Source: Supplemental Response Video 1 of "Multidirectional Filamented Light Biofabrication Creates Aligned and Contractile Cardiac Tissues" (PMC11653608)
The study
The authors use patterned, filamented light to polymerise gelatin-based (GelMA) hydrogels containing heart cells, either primary embryonic rat cardiac cells (enriched for cardiomyocytes, with some fibroblasts and endothelial cells) or human iPSC-derived cardiomyocytes. They examine how the cells are arranged and how the engineered tissues behave.

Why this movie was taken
The file has no descriptive caption; its name suggests it was made in response to reviewers. Cell type, material, cell density, culture age and any electrical stimulation are not stated, so whether these are rat or human cells, and whether they sit in a gel, is unsure. It is a single-panel, greyscale transmitted-light view with no visible fluorescent marker; some objects are out of focus. The printed clock runs from 2:04:01 PM to 2:05:02 PM on 2/24/2022, about 61 s over 62 frames (about 1 s per frame). The scale bar is 128.1 µm.

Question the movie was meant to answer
Not stated; probably, what do individual cells in this field do over about one minute, if anything?

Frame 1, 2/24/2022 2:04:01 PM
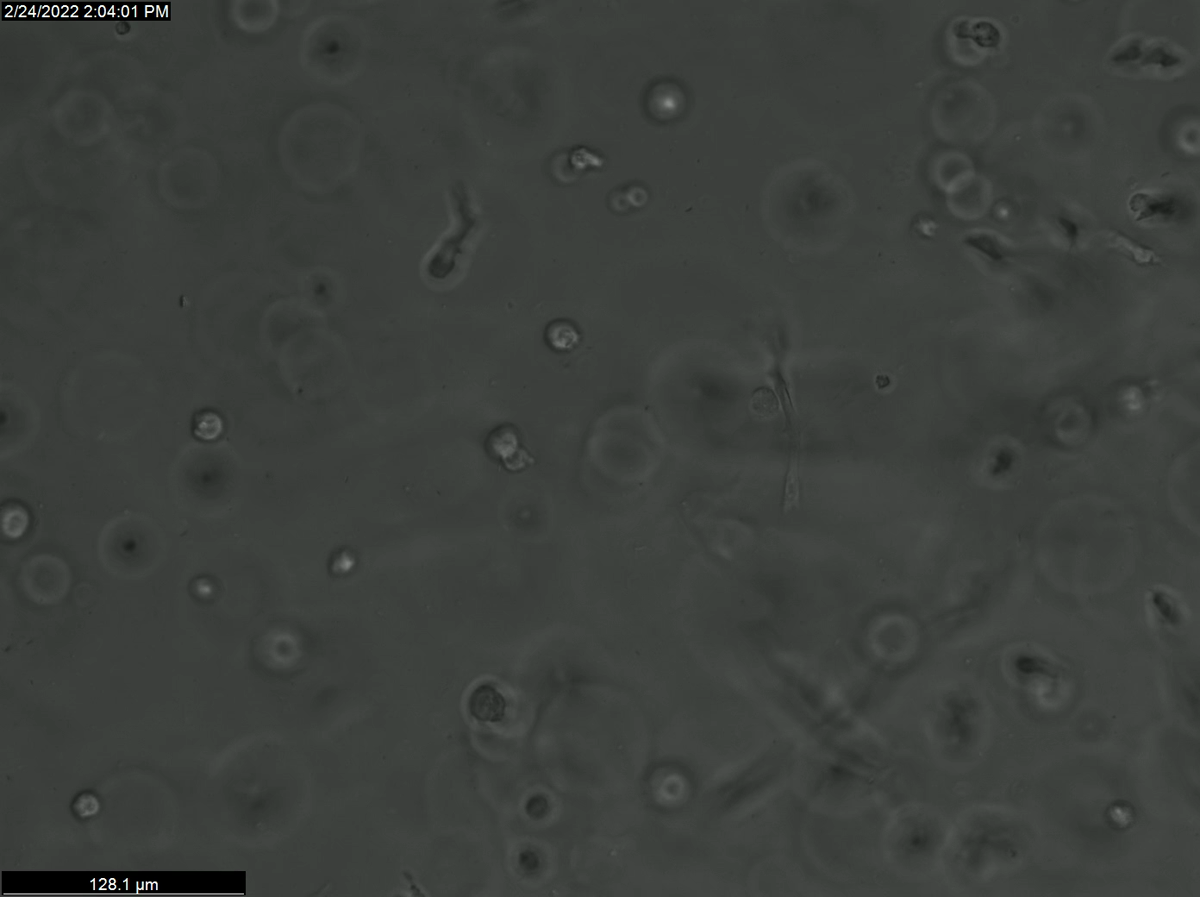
These are probably dissociated heart cells held at many depths in a soft, clear matrix: some are sharp while others blur into broad rings, as expected if they are suspended through a hydrogel rather than lying on one flat surface. Contrast comes only from refraction, so cell identity has to be inferred from shape and behaviour.

A cardiomyocyte contracts when its membrane depolarises, calcium enters and triggers more release from the sarcoplasmic reticulum, and myosin pulls on actin in the sarcomeres; pumping calcium away lets it relax. Cultured cardiomyocytes, embryonic or iPSC-derived, often do this spontaneously. To shorten visibly, a cell must deform the gel around it, and to beat in step with others it needs gap-junction contact. Fibroblasts spread and pull slowly, but do not twitch. A minute at one frame per second can therefore reveal beating, though it may undersample fast rhythms.

At the start, most cells are rounded, roughly 10–20 µm across, and isolated, so they have spread little and have few partners for electrical coupling. A few have elongated, including a slender process-bearing cell or pair spanning about 100 µm beside a round cell; it could be cardiomyocyte or fibroblast. One still frame cannot show contraction or viability.

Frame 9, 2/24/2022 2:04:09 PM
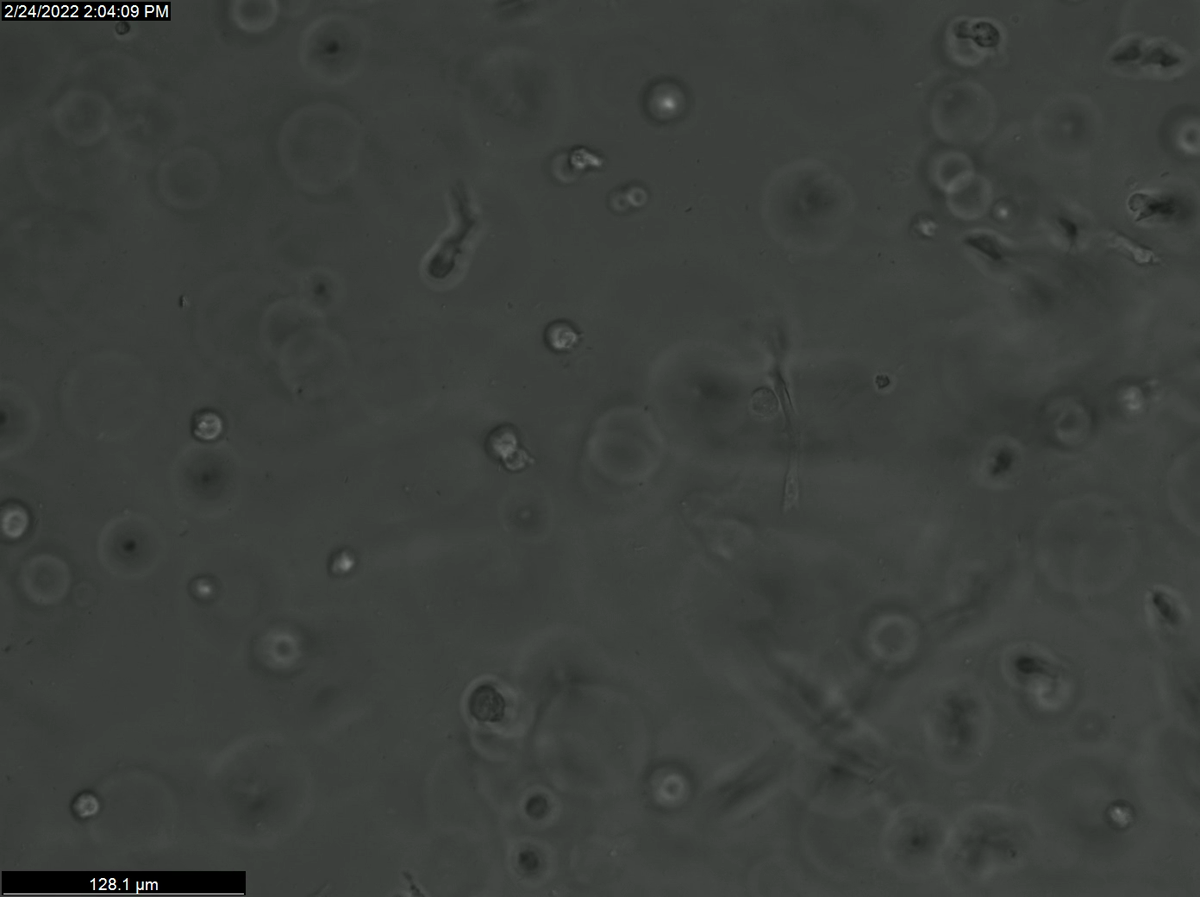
Several cells twitch within these eight seconds, so the field contains working muscle: these are probably cardiomyocytes beating one by one. The bent elongated cell shortens at 2:04:03, 2:04:05 and 2:04:08, its two ends drawing toward each other by roughly 1–2 µm, and is back at its resting length in between. A rounded cell with a lobe pulls in the small knob at the lobe's tip at 2:04:03, 2:04:05, 2:04:07 and 2:04:09. At 2:04:04 a dark, granular round cell and the round half of a necked pair each change shape for one frame.

A change that comes and goes within a second and returns to the same outline suits calcium-driven sarcomere shortening with elastic recoil. Fibroblast traction, blebbing and migration are slower, and drift would not reverse in single cells. The cells do not share their moments of contraction.

The slender cell and its round neighbour stay still, and so do many other rounded cells. Cells at all depths keep their place and focus, where loose cells would sink several micrometres per second, so something probably holds them.

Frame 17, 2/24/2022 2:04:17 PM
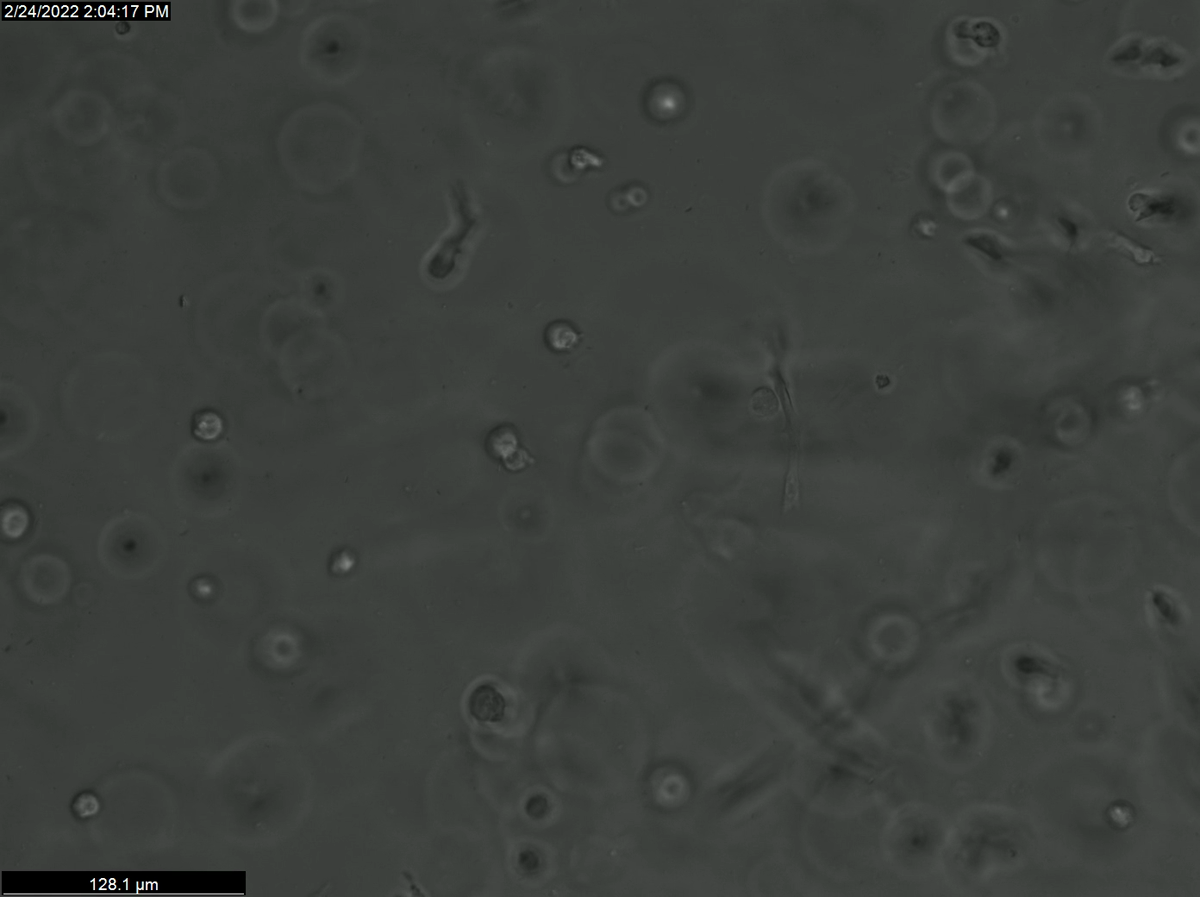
Different cells are now caught contracting, while the bent cell rests through the whole interval. The lobed cell shortens at 2:04:10 and again at 2:04:16–2:04:17, and the dark, granular round cell gives a weaker twitch at 2:04:13. A small dark round cell narrows slightly at 2:04:10 and 2:04:15–2:04:16. At 2:04:16 the rounded end of a dark elongated cell is pulled more than 1 µm toward its own body, and recoils by the next frame. Deeper down, a large blurred cell changes shape at 2:04:11–2:04:12 and 2:04:16–2:04:17.

Each cell seems to follow its own timing, as expected if separate pacemaker activity drives them and no gap-junction path links them. Field pacing, had it been applied, should have driven excitable cells together. The bent cell's silence may be a real pause, or beats that fall between frames.

The slender cell still does not shorten. The faint cell near its lower tip shows nothing beyond background noise, so it offers no sign of beating.

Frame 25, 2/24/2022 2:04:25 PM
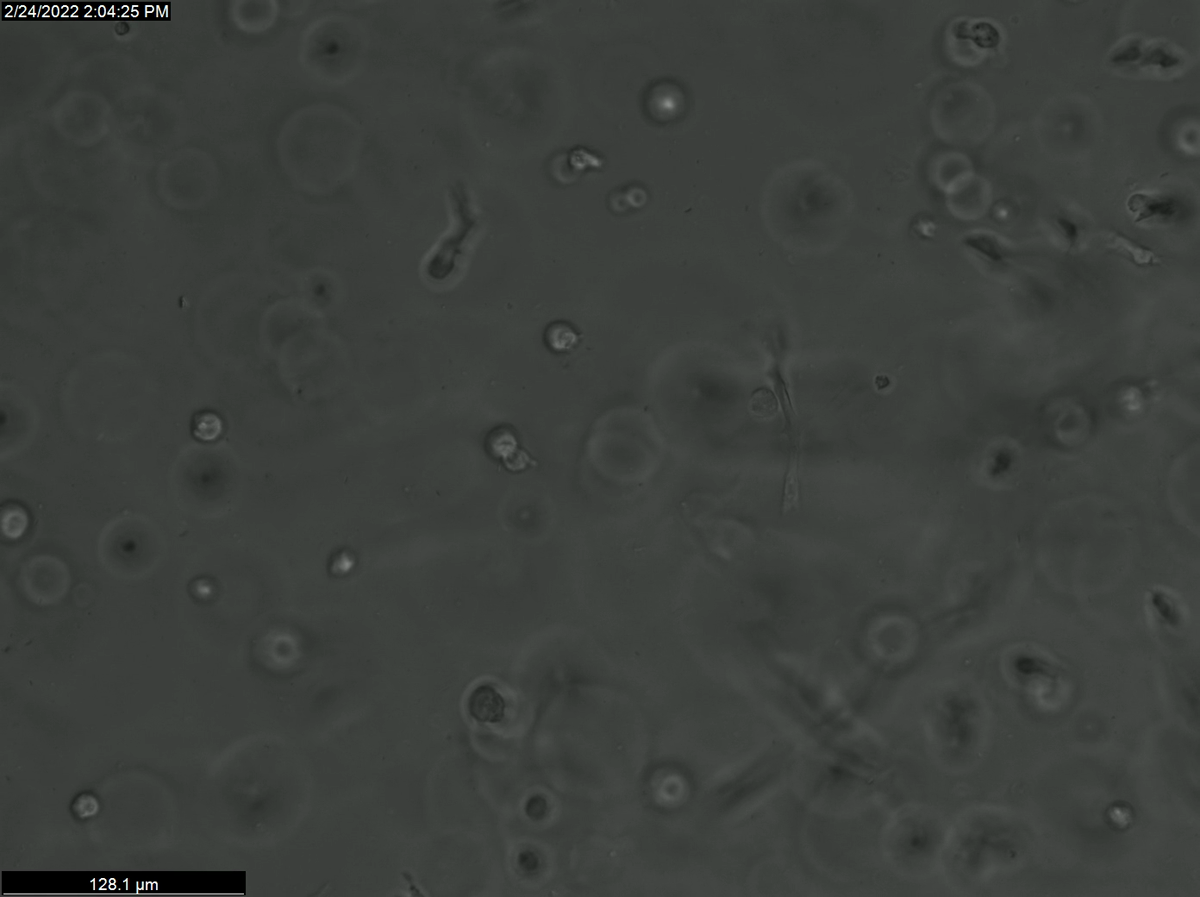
More cells join the list of those that beat. The rounded end of the dark elongated cell is pulled inward by about 1.7 µm at 2:04:18 and 2:04:22, while its tail hardly moves, so the shortening is concentrated at one end. The necked pair's round half twitches at 2:04:21. The bent cell shortens once, at 2:04:22, after more than ten seconds at rest. A bright round cell draws in its small side projection and becomes rounder at 2:04:21–2:04:23, showing that even a hardly spread cell can deform itself by nearly a micrometre.

A shape held over three frames could be separate beats each caught once, or one prolonged contraction; sampling once a second cannot tell. The lobed cell mostly stays at its resting shape.

The slender cell is a useful contrast: its length is steady to a small fraction of a micrometre, where a 5% twitch would move its ends about 5 µm closer. It is probably a fibroblast-like cell or a quiescent myocyte.

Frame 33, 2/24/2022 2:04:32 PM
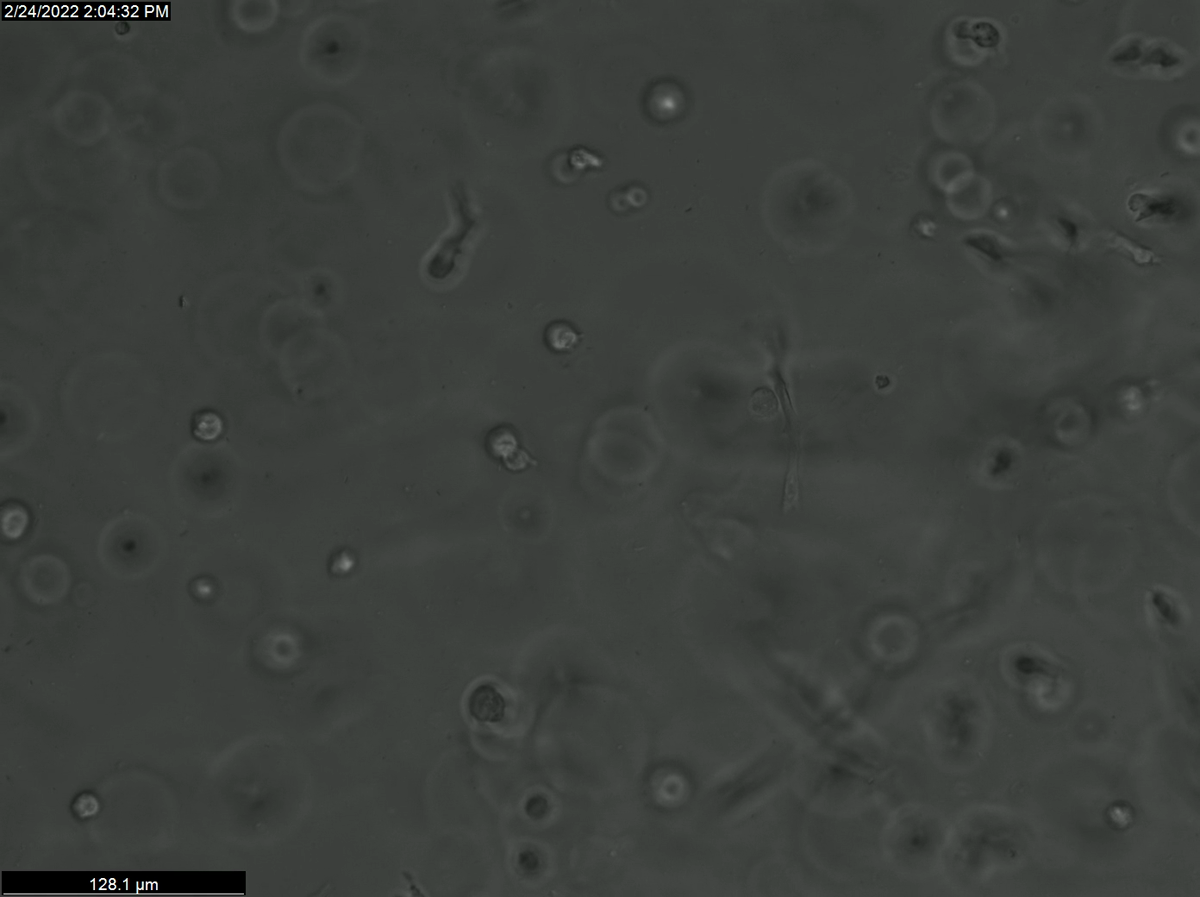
Beating continues in scattered cells, each at its own moments. At 2:04:25 the necked pair's round half, the bright round cell, the lobed cell and the small dark round cell are all caught shortened, but they then separate: the bright round cell contracts again at 2:04:28 and 2:04:30, the bent cell at 2:04:28, and the lobed cell at 2:04:30–2:04:31. Another round cell, at the field's edge, changes shape for the first time, at 2:04:31–2:04:32. The large blurred cell twitches at 2:04:27–2:04:28 and 2:04:31.

One shared frame is not coordination. With many cells each shortened for part of the time, chance will often catch several together, and a coupled group would keep coinciding.

The dark, compact cell beside a bright, rounded one also shifts slightly at 2:04:28, by less than half a micrometre. Its blur makes this a weaker case. The slender cell and many of the sharp rounded cells remain still, which leaves quiescent myocytes, non-muscle cells and dead cells all possible for them.

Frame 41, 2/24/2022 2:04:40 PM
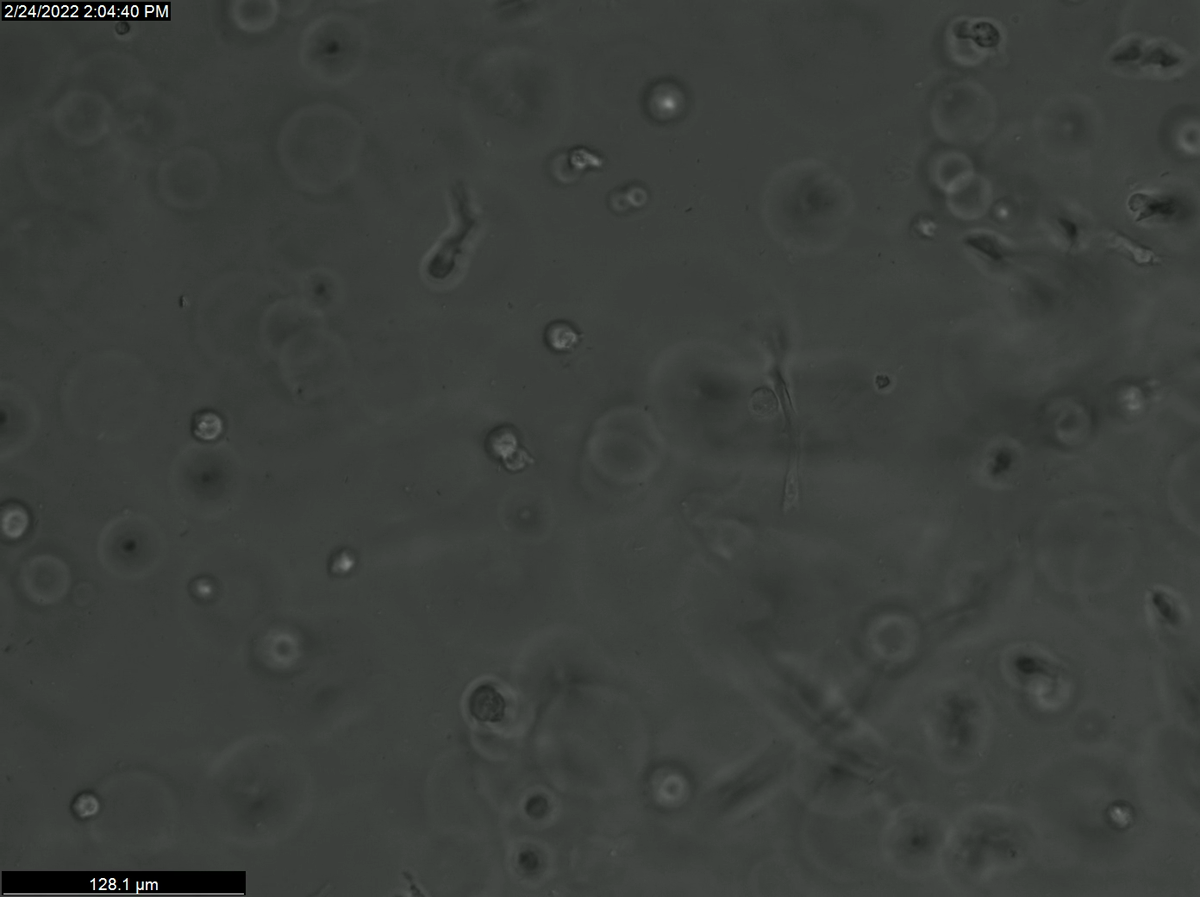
The cells keep beating individually, and their mixed timing argues against a shared rhythm. At 2:04:35 the necked pair's round half, the rounded end of the dark elongated cell, the bright round cell and the lobed cell are all shortened. Yet the dark elongated cell's end also contracts alone among these at 2:04:33 apart from the lobed cell, the necked pair contracts again at 2:04:39 without the bright round cell, and the lobed cell shortens at 2:04:37 and 2:04:40 when the others rest. The bent cell stays at rest throughout.

In other work, isolated rat heart cells beat independently and fall into step only after touching, about 90 minutes later in one microchamber study (PMC517946). Most of the beating cells here have no visible contact with each other, so separate rhythms are what one would expect.

The large blurred cell shows no further twitch after 2:04:31. It may have paused, or its beats may now fall between frames. The slender cell and the faint cell near its lower tip show no contraction.

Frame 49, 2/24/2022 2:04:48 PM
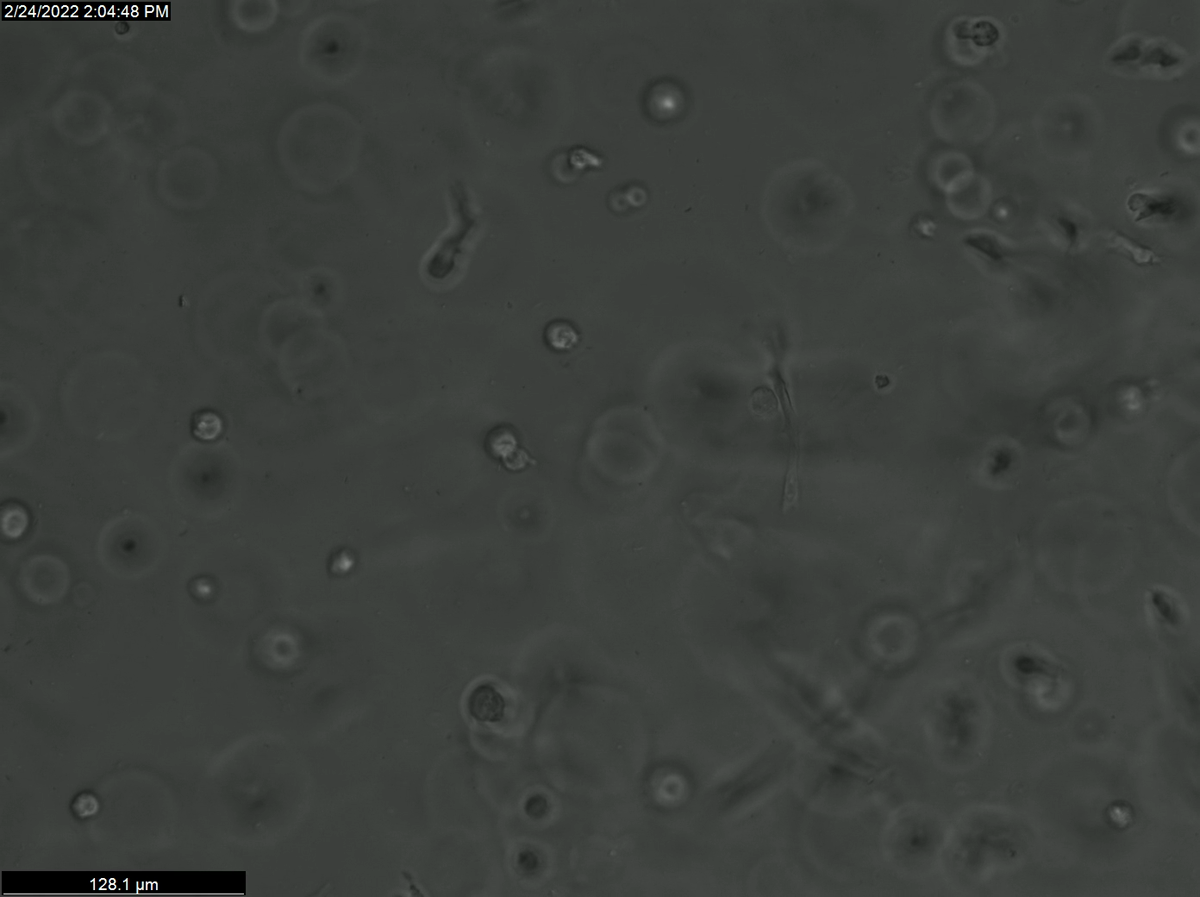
Contraction goes on in much the same cells. The rounded end of the dark elongated cell is pulled in at 2:04:41. At 2:04:44 the necked pair's round half, the bright round cell, the lobed cell and the dark, granular round cell are all shortened, the last for the first time in half a minute. The bent cell then twitches at 2:04:46, after about 18 seconds without a visible beat: its ends approach by some 2 µm, around 4% of its length, and the next frame shows it relaxed.

That full recovery, repeated over many twitches, suggests the cell shortens against an elastic restraint, whether a gel, its own cytoskeleton or its attachments. Crawling would leave a net displacement.

The amplitude caught differs from one twitch to the next, probably because the camera samples different phases of a contraction lasting less than a second. The slender cell keeps its length and its gap from its round neighbour, so either no force reaches it or the pull dies away over the distance.

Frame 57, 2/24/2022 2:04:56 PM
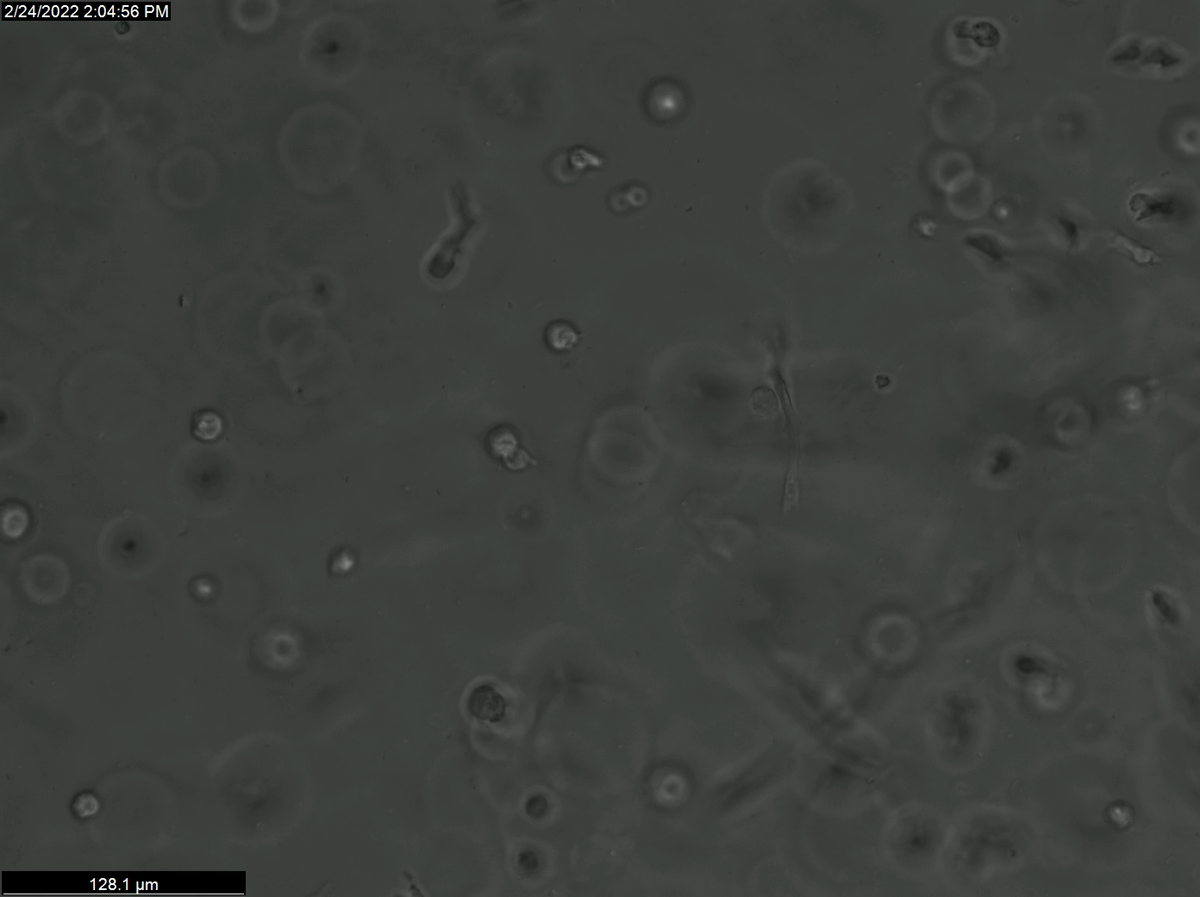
The lobed cell is now the most active: it is found shortened in every frame from 2:04:49 to 2:04:55, then relaxes. Rapid beating caught repeatedly in its contracted phase would look like this, and so would a sustained contraction, in which calcium stays high and the myofilaments do not fully let go. The degree of shortening varies between these frames, which leans a little toward repeated beats.

Other cells still give single twitches. The bright round cell contracts at 2:04:50 and 2:04:52; the necked pair's round half, the end of the dark elongated cell and the round cell at the field's edge at 2:04:53; the bent cell at 2:04:55; and the dark, granular round cell at 2:04:56.

Twitches this local show that the cells are held but not prevented from shortening. Loose cells would by now have sunk a few hundred micrometres and changed focus, yet beating and quiet cells alike keep their place. The faint cell near the slender cell's lower tip shows no change.

